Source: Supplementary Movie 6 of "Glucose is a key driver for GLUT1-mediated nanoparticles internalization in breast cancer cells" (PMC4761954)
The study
The authors give cobalt ferrite nanoparticles (about 27 nm), coated with glucose or its fluorescent analogue 2-NBDG, to cultured human breast cancer lines MDA-MB-231 (mesenchymal-like) and MCF7 (epithelial-like), compare uptake, and test local laser heating.

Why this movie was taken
It belongs to the laser-heating set (Movies 4-7) of cells treated with 2-NBDG-coated particles; Movie 8 is the untreated control. The cell is most likely MDA-MB-231, but this movie has no caption of its own. A continuous 1064 nm laser is focused through a 60X water objective on a spot of about 4 µm² where particles lie; cobalt ferrite absorbs this light more than cells do. Single panel, greyscale transmitted-light view, no fluorescent colour; an infrared filter protects the camera. Printed labels give laser power (1 mW in the first frame, 15 mW in the last) and a clock, 00:00 to 03:20, read as min:s. Image brightness differs between these frames. Scale bar 3 µm. The laser target is not labelled.

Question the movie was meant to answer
Does the cell's appearance change during irradiation as laser power is altered, and if so how, when and where?

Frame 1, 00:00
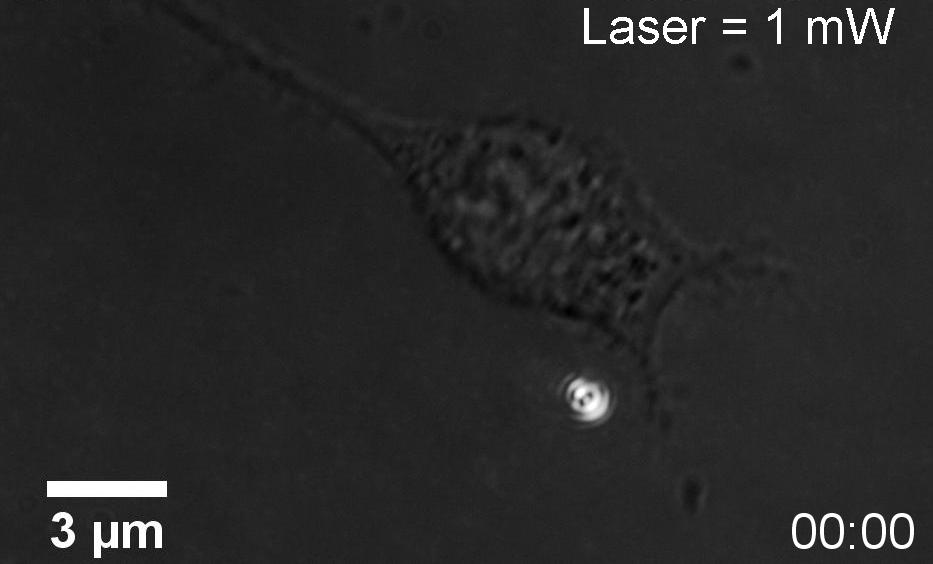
A single adherent cancer cell, most likely MDA-MB-231, is spread and apparently intact before any strong heating. Its elongated body tapers into one long, thin process, and the opposite end splits into two shorter, branching extensions. Actin and microtubules normally hold such a shape, while adhesions to the substrate resist the pull of the contractile cortex, so this polarity suggests that cytoskeleton and attachments are working. The outline is smooth, with no blebs, and the cytoplasm is densely granular, as expected from organelles and vesicles that differ in refractive index. A smoother area within the body may be the nucleus. By the printed scale bar the body is only 7-8 µm long, whereas suspended MDA-MB-231 cells measure about 13-18 µm across (PMC10786721), so the bar probably understates lengths about twofold.

Cancer cells take up glucose avidly through GLUT transporters, but a 27 nm particle is far too large for that route and probably enters by endocytosis, collecting in endosomes and lysosomes. Some dark granules could be such loaded vesicles, but without fluorescence they cannot be told from ordinary organelles.

The experiment asks whether light absorbed by cobalt ferrite makes enough local heat to damage membrane, proteins or cytoskeleton. The ringed bright spot is probably laser light reaching the camera. It lies outside the cell body, near one of the short extensions, so at 1 mW the beam seems to be parked beside the cell, and this frame serves as the baseline.

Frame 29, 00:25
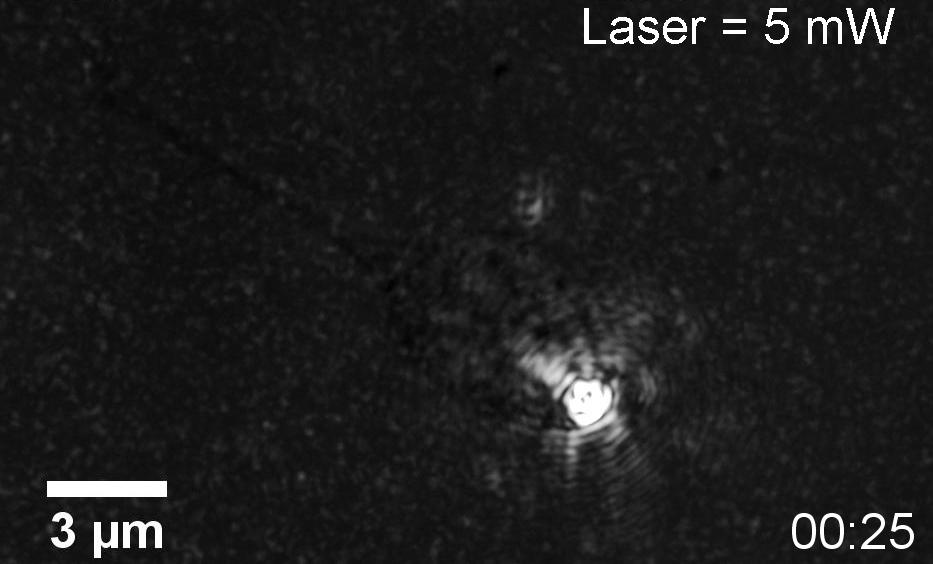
The cell tolerates 1 mW with no visible injury, even with the beam on its cytoplasm. The whole cell shifts together with the surrounding specks several times until about 00:19, so the stage was being moved and the cell did not crawl. The beam enters the body at the branched end at about 00:06, wanders over it, and settles over the cluster of dark granules, which are possibly particle-loaded endosomes or lysosomes, only from about 00:19.

During some 18 s inside the body, the last 5 s of them on that target, the cell shows no blebs, retraction or swelling, suggesting that cortex and adhesions still hold. In optical traps at this wavelength, heating reaches most of its steady value within about a millisecond and is only about 1-4 °C per 100 mW in water (PMC5700206), so at 1 mW any damaging heat would have to come from a strong absorber; subtler damage cannot be excluded.

Power then rises to 5 mW at 00:24, and heating should grow roughly in proportion. Scattered laser light now hides most of the body, so its response cannot be judged; the long process remains faintly visible and extended, giving no sign of wholesale detachment.

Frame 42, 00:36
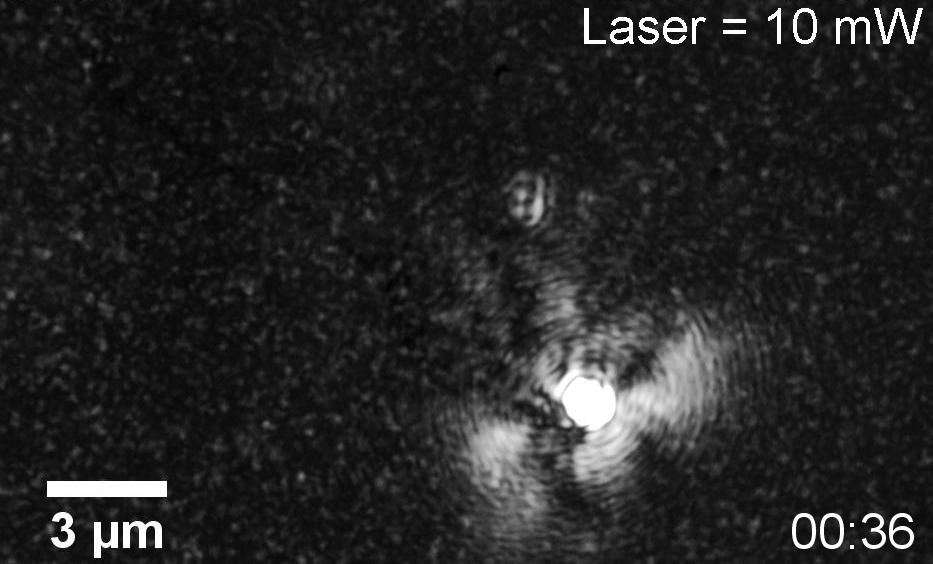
The cell's irradiated end is probably being rearranged at 10 mW. Just after the power step, the light scattered around the focus is brighter but keeps nearly the same pattern as at 5 mW. About a second later the pattern breaks up, and by 00:36 broad lobes spread in new directions although the power is constant. The beam and a nearby speck stay in place, so a stage shift is unlikely to explain this; the refractive material in or beside the focus must be moving or changing.

Heated vesicles could be shifting or rupturing, proteins could be aggregating, or the cortex could be deforming. Optical forces on granules and ordinary organelle motion are alternatives, and the movie cannot separate them. Heating itself should settle almost at once, so several seconds of change would fit slower structural or transport responses.

The lobes are scattered light, not blebs. The cell outline is hidden and the long process almost lost in the glare, so neither retraction nor survival can be judged.

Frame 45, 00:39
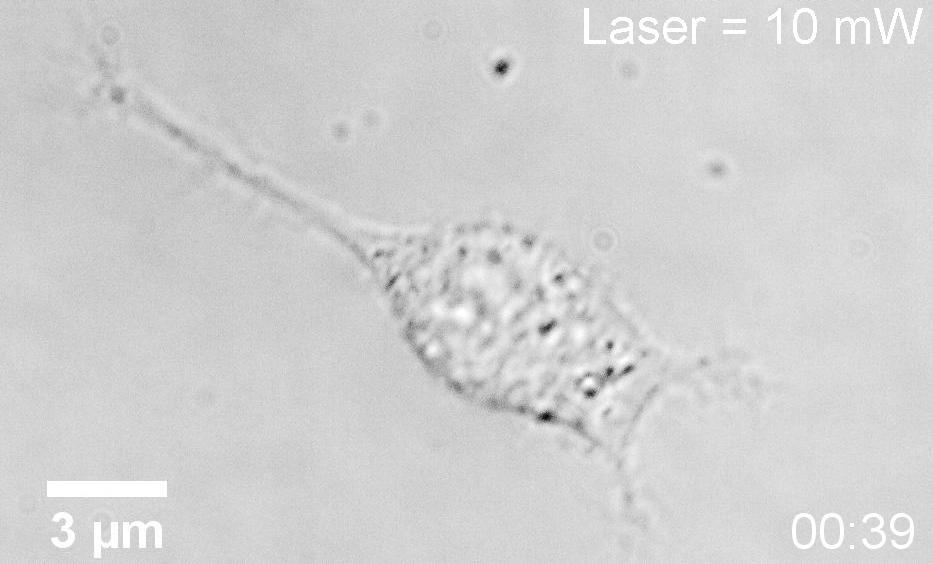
The cell has kept its overall architecture through the 5 mW step and the first seconds at 10 mW. Once the infrared filter, probably the dark edge crossing the view, cuts the glare, the body is still spread, the long process is extended to its frayed tip, and both short extensions remain. The outline shows no blebs, swelling or retraction, so the cortex still appears coupled to the membrane and the adhesions still bear tension.

Dark granules remain clustered at the irradiated end, around a small bright spot. This spot lies about half a micrometre, by the scale bar, from where the beam was centred at 1 mW, so it is more likely a refractile vesicle than residual laser light. Compared with 00:03, before the beam reached them, the granules beside it have changed more than those in most of the cell: a dark clump is now a short chain of separate granules. That fits the restless scatter at 10 mW, although image contrast also differs and ordinary vesicle motion would contribute.

Any heat damage is therefore either confined to that cluster or not yet visible; heat probably spreads quickly into the surrounding water. Membrane leakage or protein damage could still be hidden.

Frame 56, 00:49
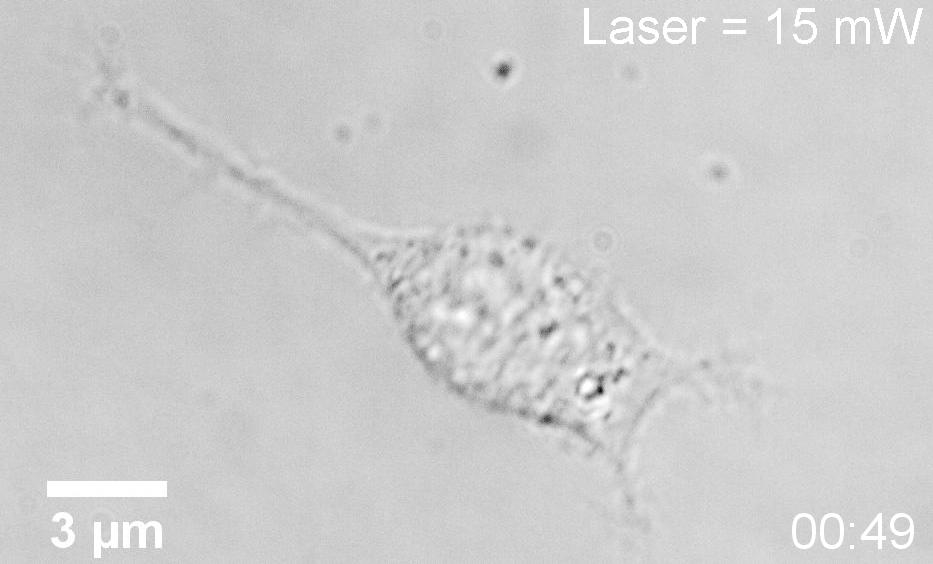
The cell withstands 15 mW, reached by 00:41, for about 6 s without visible injury. Then, between 00:47 and 00:49, a small change appears at the irradiated end: the bright spot among the dark granules becomes wider and gains a stronger dark rim, with dark material now concentrated on one side. The granules touching it had already shifted slightly over the preceding seconds. A heated, particle-loaded vesicle may be swelling or starting a tiny vapour bubble, or optical forces may be gathering granules at the focus. However, granules elsewhere and the speck outside the cell soften at the same moment, so a focus shift may account for part of the change, and persistence is needed to confirm it.

The response, if real, stays within about a micrometre. The body remains spread, the long process and both short extensions stay anchored, and no blebs form, so cortex and adhesions apparently still hold. This fits heating confined near the absorber, though hidden membrane or protein damage remains possible.

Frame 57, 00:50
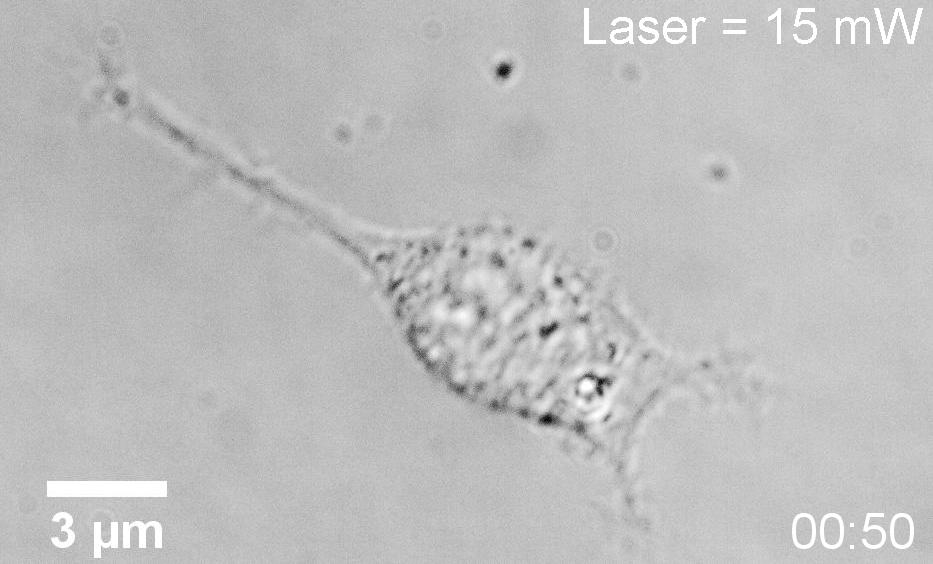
The disturbance inside the irradiated end has persisted and is probably a real, local rearrangement. Granules across the rest of the cell and the speck outside it have sharpened again, yet the bright spot keeps its dark rim and now looks rounder, with a clearer halo. This weakens my earlier suggestion that defocus caused the change, although refocusing probably adds to the contrast.

The neighbouring dark granules, separate from the rim a second ago, now lie against it, a shift of roughly a quarter of a micrometre, while granules farther away hold their positions. The focused beam may be pulling refractile vesicles inward, or a heated vesicle may be swelling into them. A tiny vapour bubble would also give a bright centre with a dark rim. Residual laser light is a less likely source of the bright centre, because it sits off the beam's centre and was about as bright at 10 mW.

The cortex and adhesions still appear to hold: the outline has no blebs, and the long process and short extensions remain spread.

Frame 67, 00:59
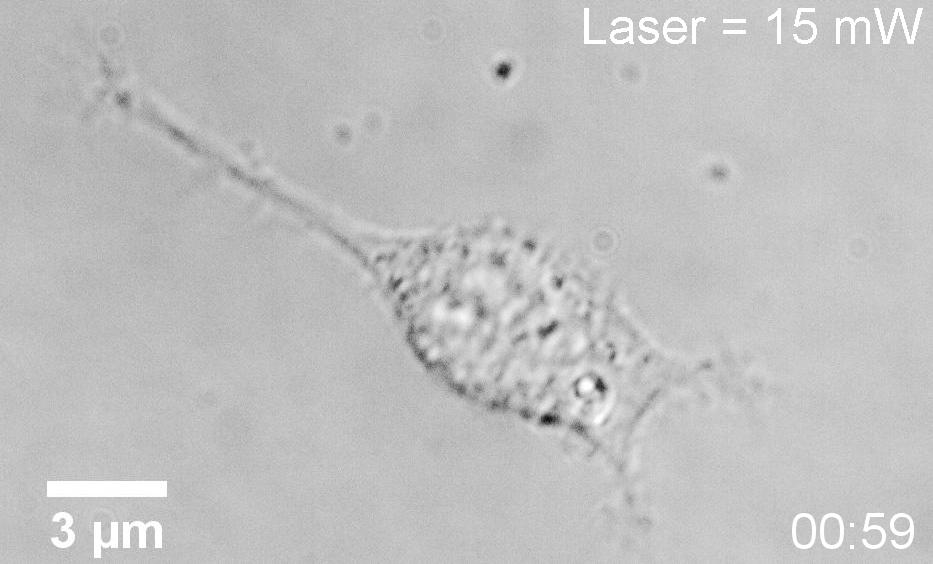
The irradiated end continues to rearrange for about four seconds at 15 mW and then nearly stabilises. Between 00:50 and 00:54, the ragged granules touching the bright spot draw into a compact dark cap on its rim, and a smooth bright arc forms a little way off, on the side facing the short extensions. Both persist to 00:59 with little further change.

The arc curves roughly around the bright centre, so it may be a diffraction fringe from a newly formed refractile body; the edge of a swelling vesicle or small fluid-filled vacuole is also possible. A heated, particle-loaded lysosome could swell, while optical forces could pack granules into the cap. A steady vapour bubble remains possible, but stability does not identify it. A slight focus change may sharpen the arc.

Granules farther away largely keep their positions, and the long process and short extensions remain spread without blebs. The visible response therefore stays local, with adhesions apparently holding.

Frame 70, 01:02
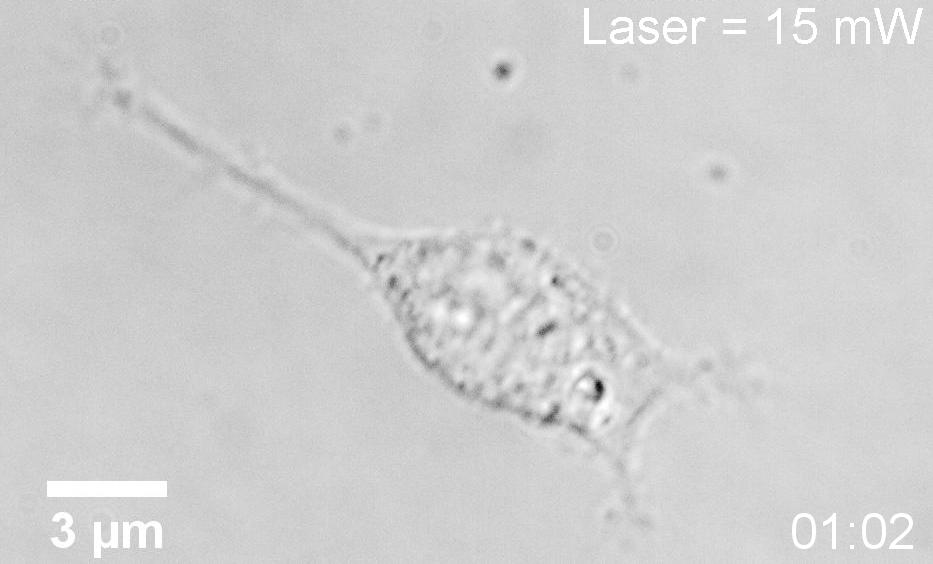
The cell shows no convincing new response over these three seconds at 15 mW. At 01:00 the body briefly appears dark-edged and the long process almost vanishes, but specks outside the cell change too and everything largely recovers by 01:02, so this is a focus sweep and not rounding or retraction.

The sweep does show depth. Rounded structures in the body toward the long process may be nucleoli, which would place the nucleus away from the irradiated end. Where the bright arc lay, a small round refractile body appears in the other plane, and a similar one sits farther from the focus. The arc could therefore also be the edge of a separate vesicle, which makes a swelling vacuole less likely.

The altered granule cluster persists at every depth, supporting a real refractile structure there. Its cap looks denser and its centre smaller than at 00:59, but focus may explain that. The process and short extensions remain anchored, with no blebs.

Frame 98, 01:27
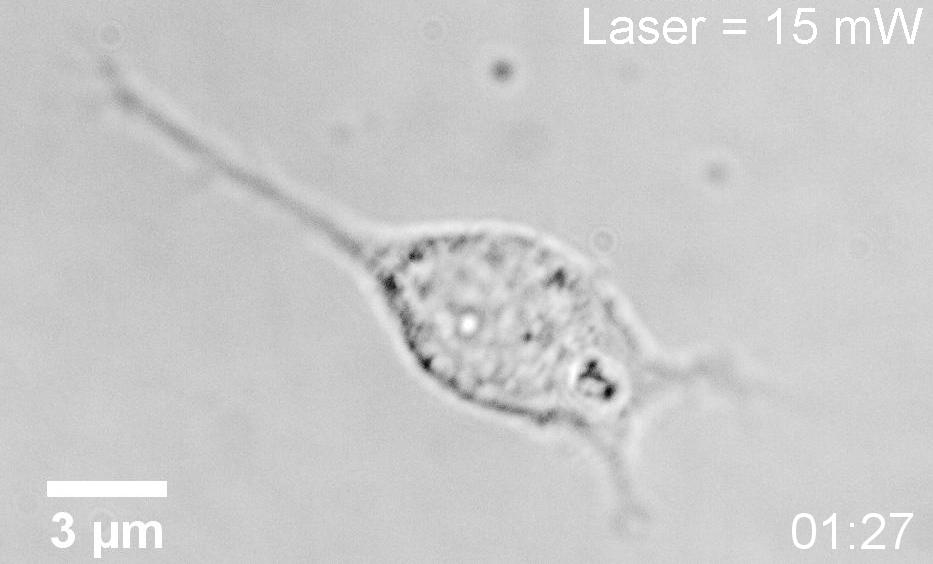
The vesicle cluster at the irradiated end keeps reorganising at a constant 15 mW, while the rest of the cell holds its shape. By 01:06, at nearly the same focus as 01:02, the solid dark cap has broken into smaller pieces around a paler centre, although granules elsewhere in the cell stay almost unchanged. This suggests loaded endosomes or lysosomes shifting, clumping or deforming under heat or optical force; protein aggregation or ordinary vesicle motion could contribute. The broken, angular shape argues against a single stable round bubble. Between 01:19 and 01:27 the cluster is an irregular, branched mass about a micrometre across whose outline shifts slightly, but no more than granules elsewhere do, so that part is weak evidence for a laser effect.

The darker body edge and blurred process reflect focus, because specks outside the cell change too. The arc beside the cluster also comes and goes with focus and at times doubles into concentric arcs, which favours a diffraction fringe over a vesicle edge.

The process and both short extensions stay anchored, without blebs, so cortex and adhesions apparently still hold after about 46 s at this power.

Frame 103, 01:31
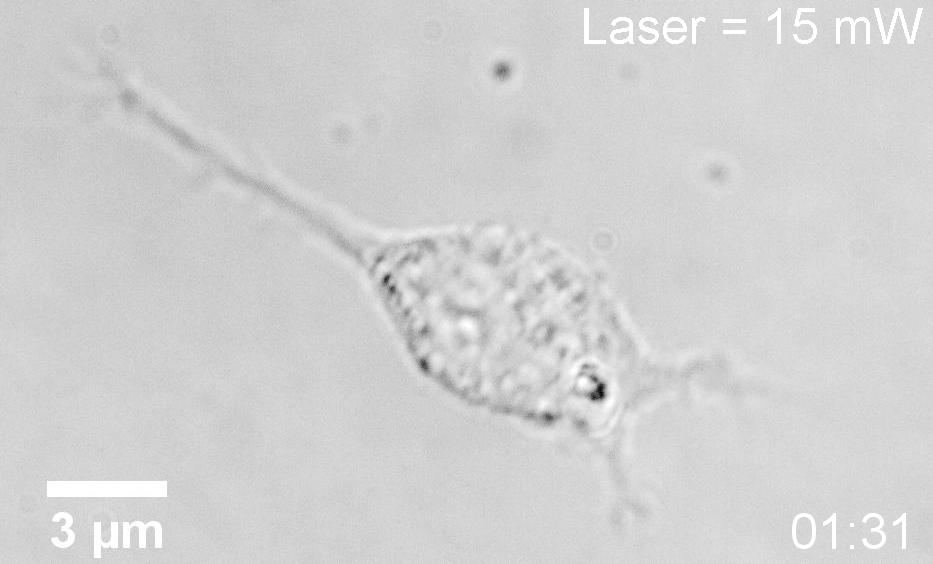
The irradiated vesicle cluster is still rearranging at 15 mW, now on a timescale of a few seconds. At 01:31 dark material is packed on the side facing the short extensions, beside a bright centre. At nearly the same focus three seconds earlier, it formed a looser, broken ring. Optical force gathering loaded vesicles, or heat making them clump or deform, could produce this, but a small remaining focus difference may exaggerate it. The branched shape I described at 01:27 looks different only a second later as focus moves, so its outline alone is weak evidence against a bubble.

The dark cell edge during this focus sweep fades again and is not rounding. In the plane where the surrounding specks are sharp, probably near the substrate, fine fibres fringe the long process and its tip. They are probably filopodia or retraction fibres, and their unchanged positions suggest that adhesions still hold. Granules elsewhere and the possible nucleoli also match whenever focus returns, so the visible response remains local, with no clear blebbing.

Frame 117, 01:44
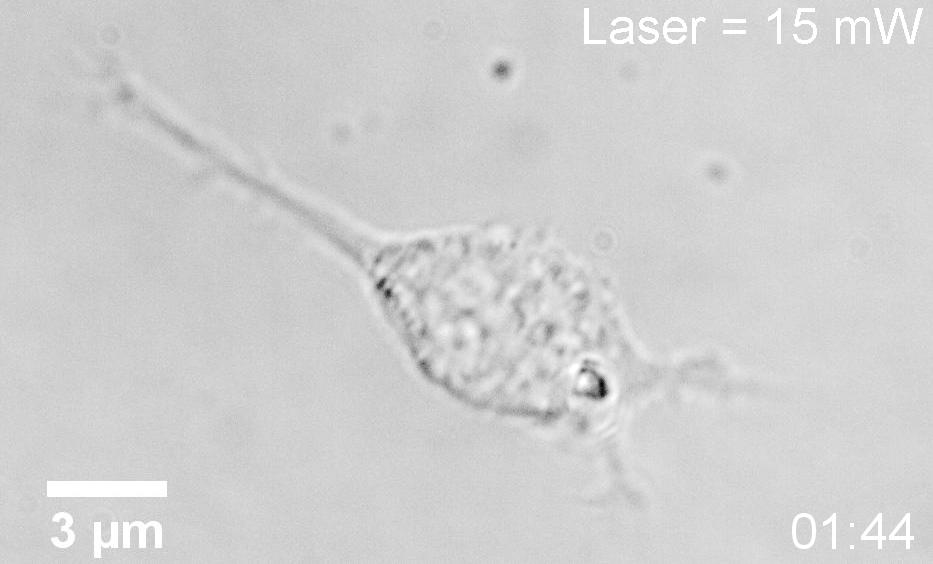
The irradiated vesicle cluster persists at 15 mW and changes only modestly over these 13 seconds. At similar focus, the separate dark clumps of 01:31 have become a smoother, more continuous rim around a wider bright centre by 01:44. Heated vesicles could be fusing or swelling, or optical force could be packing them together, but 01:33 and 01:42 look much alike at another depth, so a small focus difference may explain part of this. The cluster also stays dark in planes where most granules blur, as a tall, dense or light-absorbing structure would; particle loading is possible but unproven.

About 3 µm from the cluster, the lower short extension has changed: its forked tip draws back about half a micrometre and its fine branches rearrange, one spreading sideways as a thin arm, while the outside specks stay put. This is probably ordinary protrusion turnover, though mild heat or stress could contribute, and it qualifies my description of both extensions as fixed. The dark body edge was again only focus; the long process remains extended, without blebs.

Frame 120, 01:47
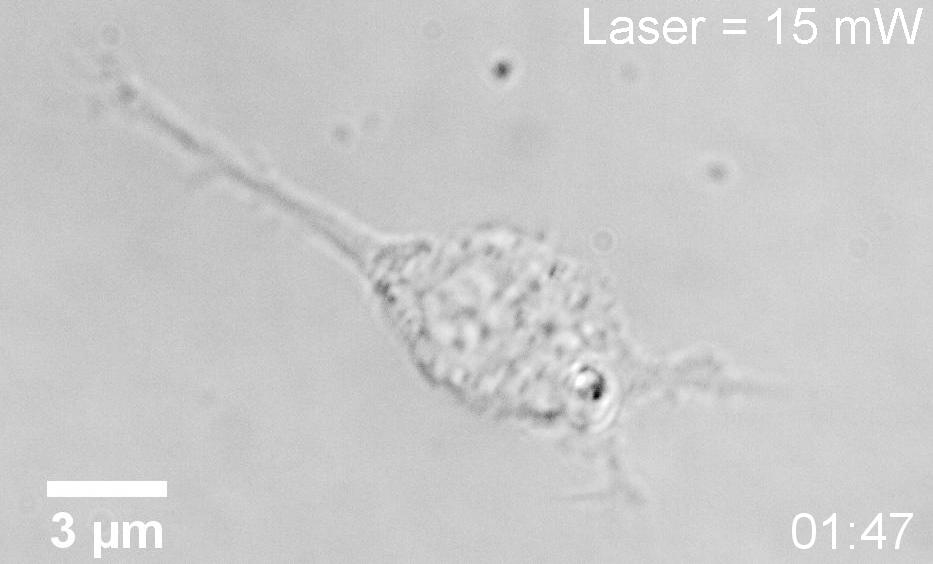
The cell shows no convincing new injury over these three seconds at 15 mW, while the irradiated vesicle cluster keeps shifting slightly. The smoother rim of 01:44 looks beaded a second later, and by 01:47 a rounder bright centre has its darkest material packed on the side facing the short extensions. Focus changed most during the first second. The smaller later rearrangement could come from optical force or heat moving dense vesicles, but residual focus drift can also explain it. The change in the rim does not support my suggestion that vesicles were fusing or swelling.

The body's darker, bumpier edge and fading shoulder near the short extensions appear with that focus change, so they are not evidence of rounding or blebbing. This depth also shows a faint curved boundary around the rounded structures toward the long process. It is probably the nuclear envelope around nucleoli, which would place the nucleus several micrometres from the target.

A fine side branch on the lower extension is clearer, probably a filopodium coming into focus. The long process remains extended, suggesting that its adhesions still hold.

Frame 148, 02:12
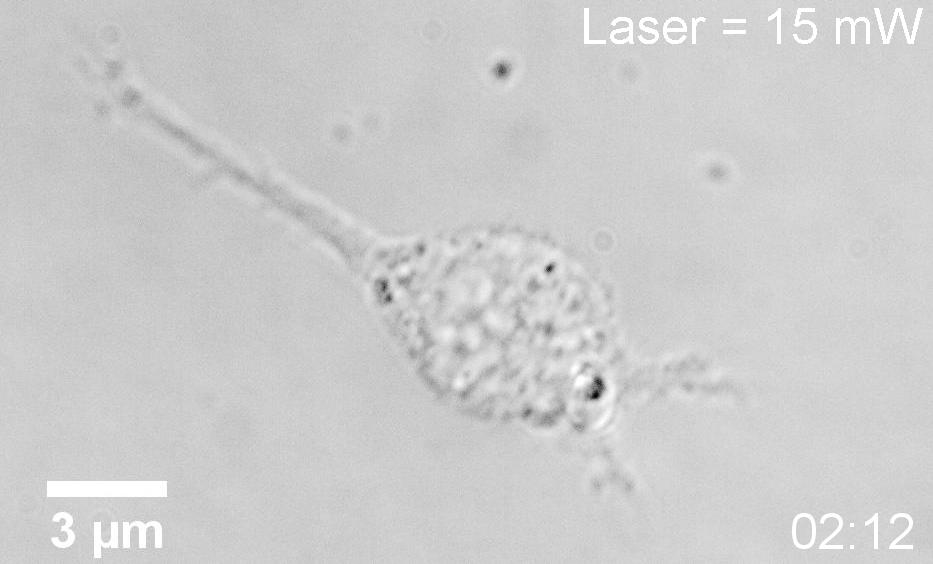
The cell is now drawing in the thin protrusions at its irradiated end, the clearest change yet beyond the vesicle cluster. The lower extension's fine side branch shortens and disappears within about 8-12 s, behaviour that supports calling it a filopodium. The longer short extension then loses roughly 1 µm from its tip over the interval and becomes beaded. Because outside specks stay sharp and in place, focus or stage movement does not easily explain this.

Actin disassembly, retrograde flow or weakening tip adhesions could drive such withdrawal. Mild heat or stress may contribute, but ordinary protrusion turnover also fits this pace, so the laser cannot be named as the cause.

The cluster keeps its dark, one-sided mass with only small shifts. The body looks slightly smoother and rounder, and a few distant granules and pale round structures stand out more, possibly as the cell changes height; early rounding is only a guess. The long process remains extended and no blebs form, so adhesion loss, if any, is limited to the short extensions.

